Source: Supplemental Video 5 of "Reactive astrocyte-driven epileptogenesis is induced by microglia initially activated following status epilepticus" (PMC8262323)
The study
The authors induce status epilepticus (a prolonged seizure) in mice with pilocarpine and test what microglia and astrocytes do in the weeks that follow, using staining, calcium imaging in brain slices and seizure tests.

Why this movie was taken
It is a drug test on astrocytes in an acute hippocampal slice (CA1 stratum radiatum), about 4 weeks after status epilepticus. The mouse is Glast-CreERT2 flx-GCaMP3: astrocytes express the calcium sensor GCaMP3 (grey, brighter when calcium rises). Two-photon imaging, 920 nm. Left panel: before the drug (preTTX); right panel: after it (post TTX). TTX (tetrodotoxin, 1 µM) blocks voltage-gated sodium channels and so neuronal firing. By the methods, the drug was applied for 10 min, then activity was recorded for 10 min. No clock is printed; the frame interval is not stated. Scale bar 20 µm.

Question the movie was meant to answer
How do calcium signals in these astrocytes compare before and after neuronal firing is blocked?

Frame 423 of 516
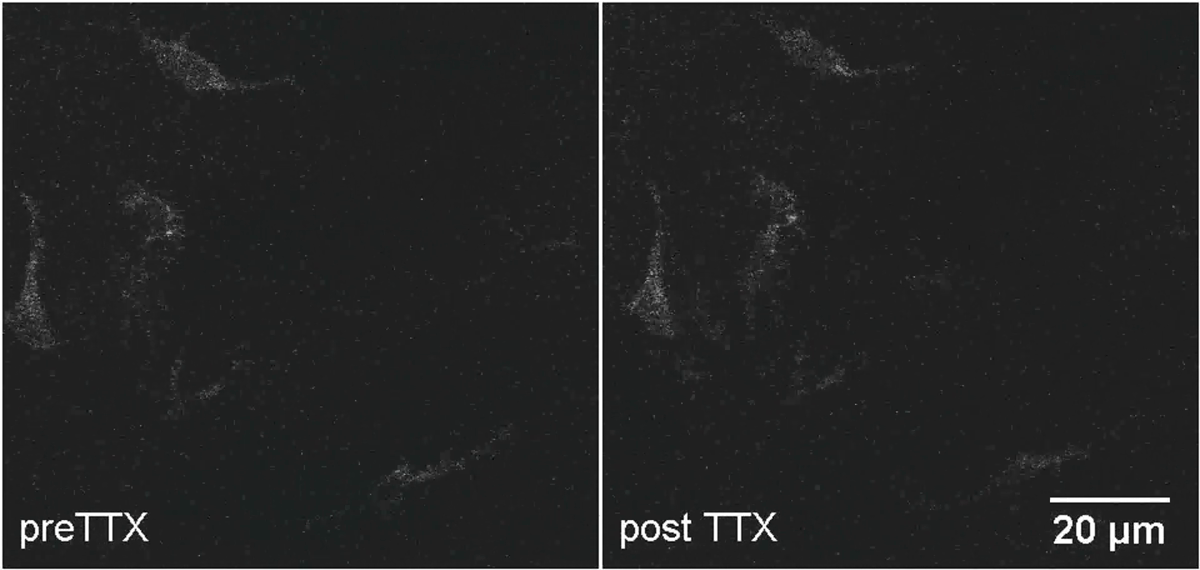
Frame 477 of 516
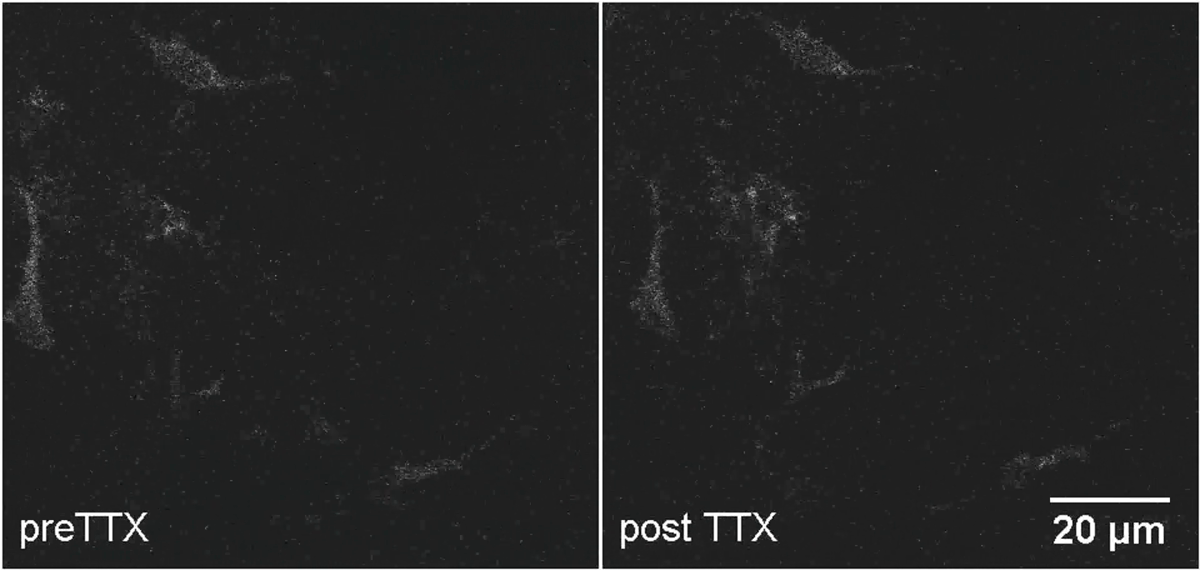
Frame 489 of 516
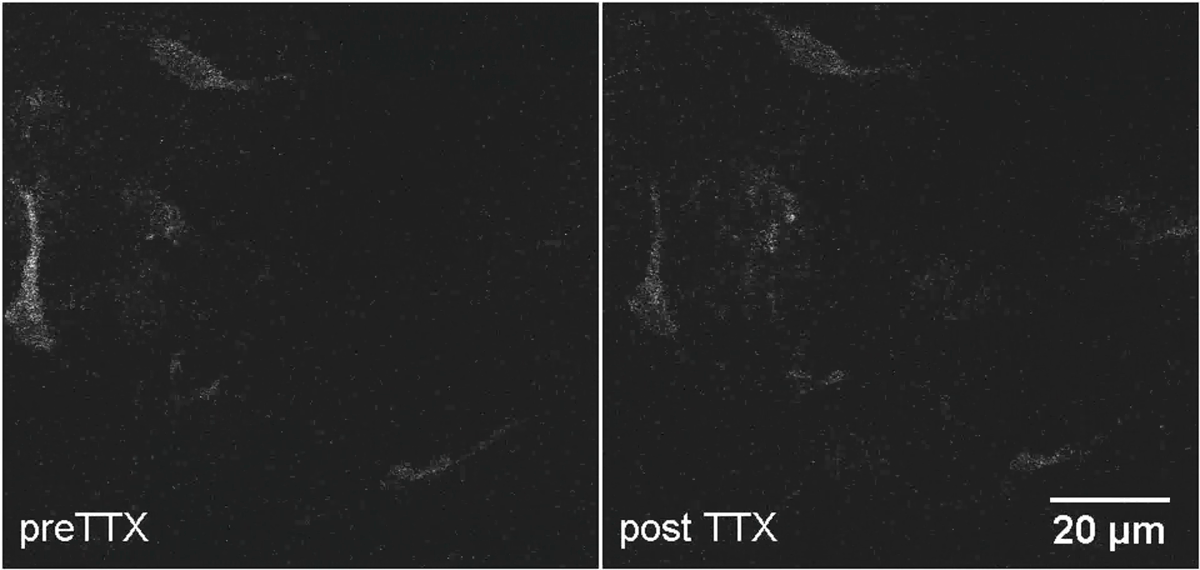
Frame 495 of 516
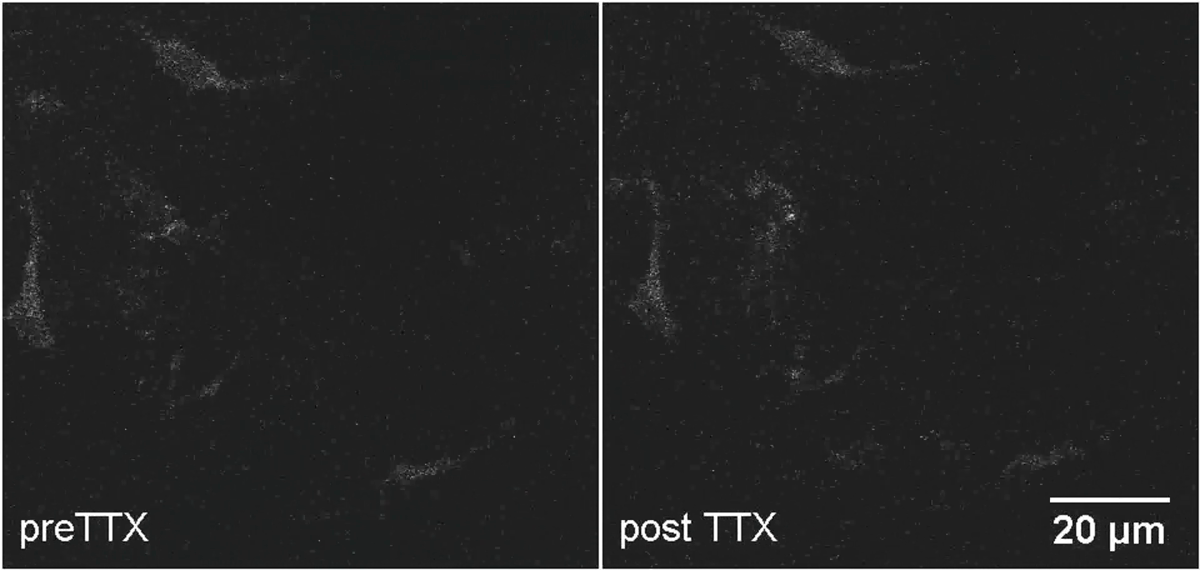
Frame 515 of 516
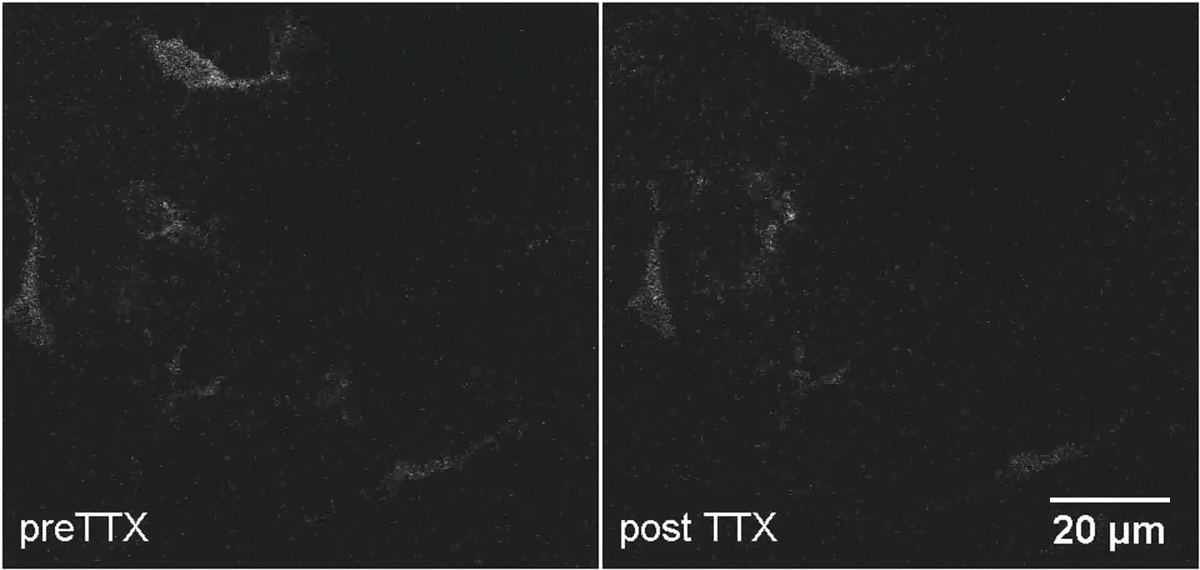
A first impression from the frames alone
A failed branch rise precedes a full inward wave in the same process by about a dozen frames. At 477 the far process is bright but the soma barely responds, and by 485 the signal has subsided. At 489 the whole process and the soma are bright. Earlier rises in this process (about 255, 351 and 389) also failed to recruit the soma and were more widely spaced. IP3 receptors are co-activated by IP3 and calcium, so the first rise may have left residual IP3 or calcium that lowered the threshold for the second. This suggests a branch that integrates closely spaced inputs. The alternative is that the second input was simply larger.

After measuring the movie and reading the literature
Larger branch calcium rise reaches the soma
In one astrocyte a small calcium rise in a branch died out before the cell body, and about 12 frames later a clearly larger rise in the same branch travelled into it, but this is a single pair, so whether the first rise primed the second is untested.

The decisive test of priming, paired stimulation at matched size and varied interval, cannot be run on these movies. What follows is one pair of events in one cell, plus a small pooled count.

What is seen: before TTX, the left-edge astrocyte's far process rises at frame 476 (dF/F 3.2), fades through the mid process (1.5) and stalk (0.5), and leaves the soma flat. It falls to about a tenth of its peak, then rises again at 487-488 (5.2), fills the mid process (3.4) and stalk (2.1), and the soma follows at 491 (1.5). No repeated frames, jumps or saturation explain it.

The reading that the branch integrates closely spaced inputs is not supported. The second rise was 1.66 times larger in the far process and 2.3 times in the mid process. It was the largest of six pre-TTX far-process events and the only one of six to reach the soma. Size and interval are therefore confounded in the only pair.

The pooled data favour size only in part. In the first set (25 events, 7 recordings, 5 cells) recruiting events were larger in 12 of 13 within-recording comparisons (p=0.021). They also had shorter gaps in 6 of 7 (p=0.067), which speaks for priming and against my first, unstratified result. Adding two more movies, which I measured last, weakened both. The total for size became 15 of 18, with one cell whose two largest branch events failed. Short-gap events recruited in 2 of 5 cases against 13 of 40 others, and three short-gap events following failures all failed again. In this same cell after TTX, a larger far-process event (6.3) also failed. Size is thus the likelier account of this pair, not a rule. In half of the first eight recruiting events the branch led by only one frame, so direction is uncertain there.

I also withdraw most of an earlier argument: the supposed close pairs at 249-259 and 134-153 are plateaus, with troughs at 76-82% of peak.

Mechanism is untested. A small residual remained in the distal branch (8-13% of the first peak), none detectable in the stalk or soma.

The source paper measured somata only; Fig 2A probably includes this soma, not the branch. The general phenomenon is published: CA1 astrocyte events that start distally and fade or reach the soma, with higher preceding calcium linked to poorer propagation at low arousal (PMC11089000). What is left as new is a single example in post-seizure tissue.

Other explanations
(1) Priming by residual IP3/Ca2+ (first reader), about 15%. FOR: 12-frame gap; small distal residual; in the first pooled set 2 of 2 short-gap (<=20 frames) events recruited versus 6 of 23 others, and within recordings recruiting events had the shorter gap in 6 of 7 comparisons (p=0.067). That runs against my earlier statement that interval made no difference (unstratified p=0.54). AGAINST: one of those 2 followed a successful event, not a failure; adding the AIN-76A and 2-APB movies gives 2 of 5 short-gap versus 13 of 40 others, with 3 short-gap events (gaps 6, 15, 10) after failures all failing; no residual seen in stalk or soma; second rise larger. My earlier counter-example of close pairs in the same cell is weak: 249-259 and 134-153 are plateaus with troughs at 76-82% of peak; only the post-TTX 462-474 group dips to about a third, and it is small and under TTX. (2) Slow change of state (stores, excitability of mid process), about 15%: 476 already spread further (mid dF 26) than the earlier failures (at most 18), a check. (3) Out-of-plane or second-branch input to the stalk, about 10%: stalk and mid process peak in the same frame, one imaging plane. (4) Artefact: none found.

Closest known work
Nearest: PMC11089000 (opened, passages), Rupprecht 2024, CA1 astrocytes in awake mice. Same: events start in distal processes and either reach the soma or 'decayed and failed to activate the cell body', read as thresholding; failures had low calcium amplitude and low arousal. At low arousal the propagation slope was NEGATIVELY correlated with mean dF/F in the previous 20 s, opposite to priming. Differs: in vivo, healthy, population averages. Left as new: only one example pair in a post-seizure slice. PMC11649242 (opened), Lines 2024: soma recruited when about 23% of the arbor is active, IP3R2 needed; differs: cortex, sensory-evoked, extent not interval. PMC6284150 (opened): model, soma spikes need one or more process spikes before enough Ca2+ diffuses in. PMC4444818 (opened): CA1 astrocyte Ca2+ facilitates then depresses in repetitive stimulation; not branch-to-soma. PMC10278990, PMC6277884: search listings only, not opened.

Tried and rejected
Duplicate-frame, drift and saturation checks: no artefact. Unstratified interval test p=0.54, replaced by the stratified one, p=0.067. Multi-peak events as counter-evidence: mostly plateaus, so largely withdrawn. Size as a general rule: rejected by the AIN-76A D34 cell and the post-TTX 134-153 event. The tissue ring around the process rises modestly with both events, uninformative. CPA bottom cell left out, as its process spot may belong to another cell. ROIs outside the index cell were placed by eye without registration, some share a cell, and events in one recording are not independent. Events with the soma already active were excluded. Seconds not used: frame interval unstated.

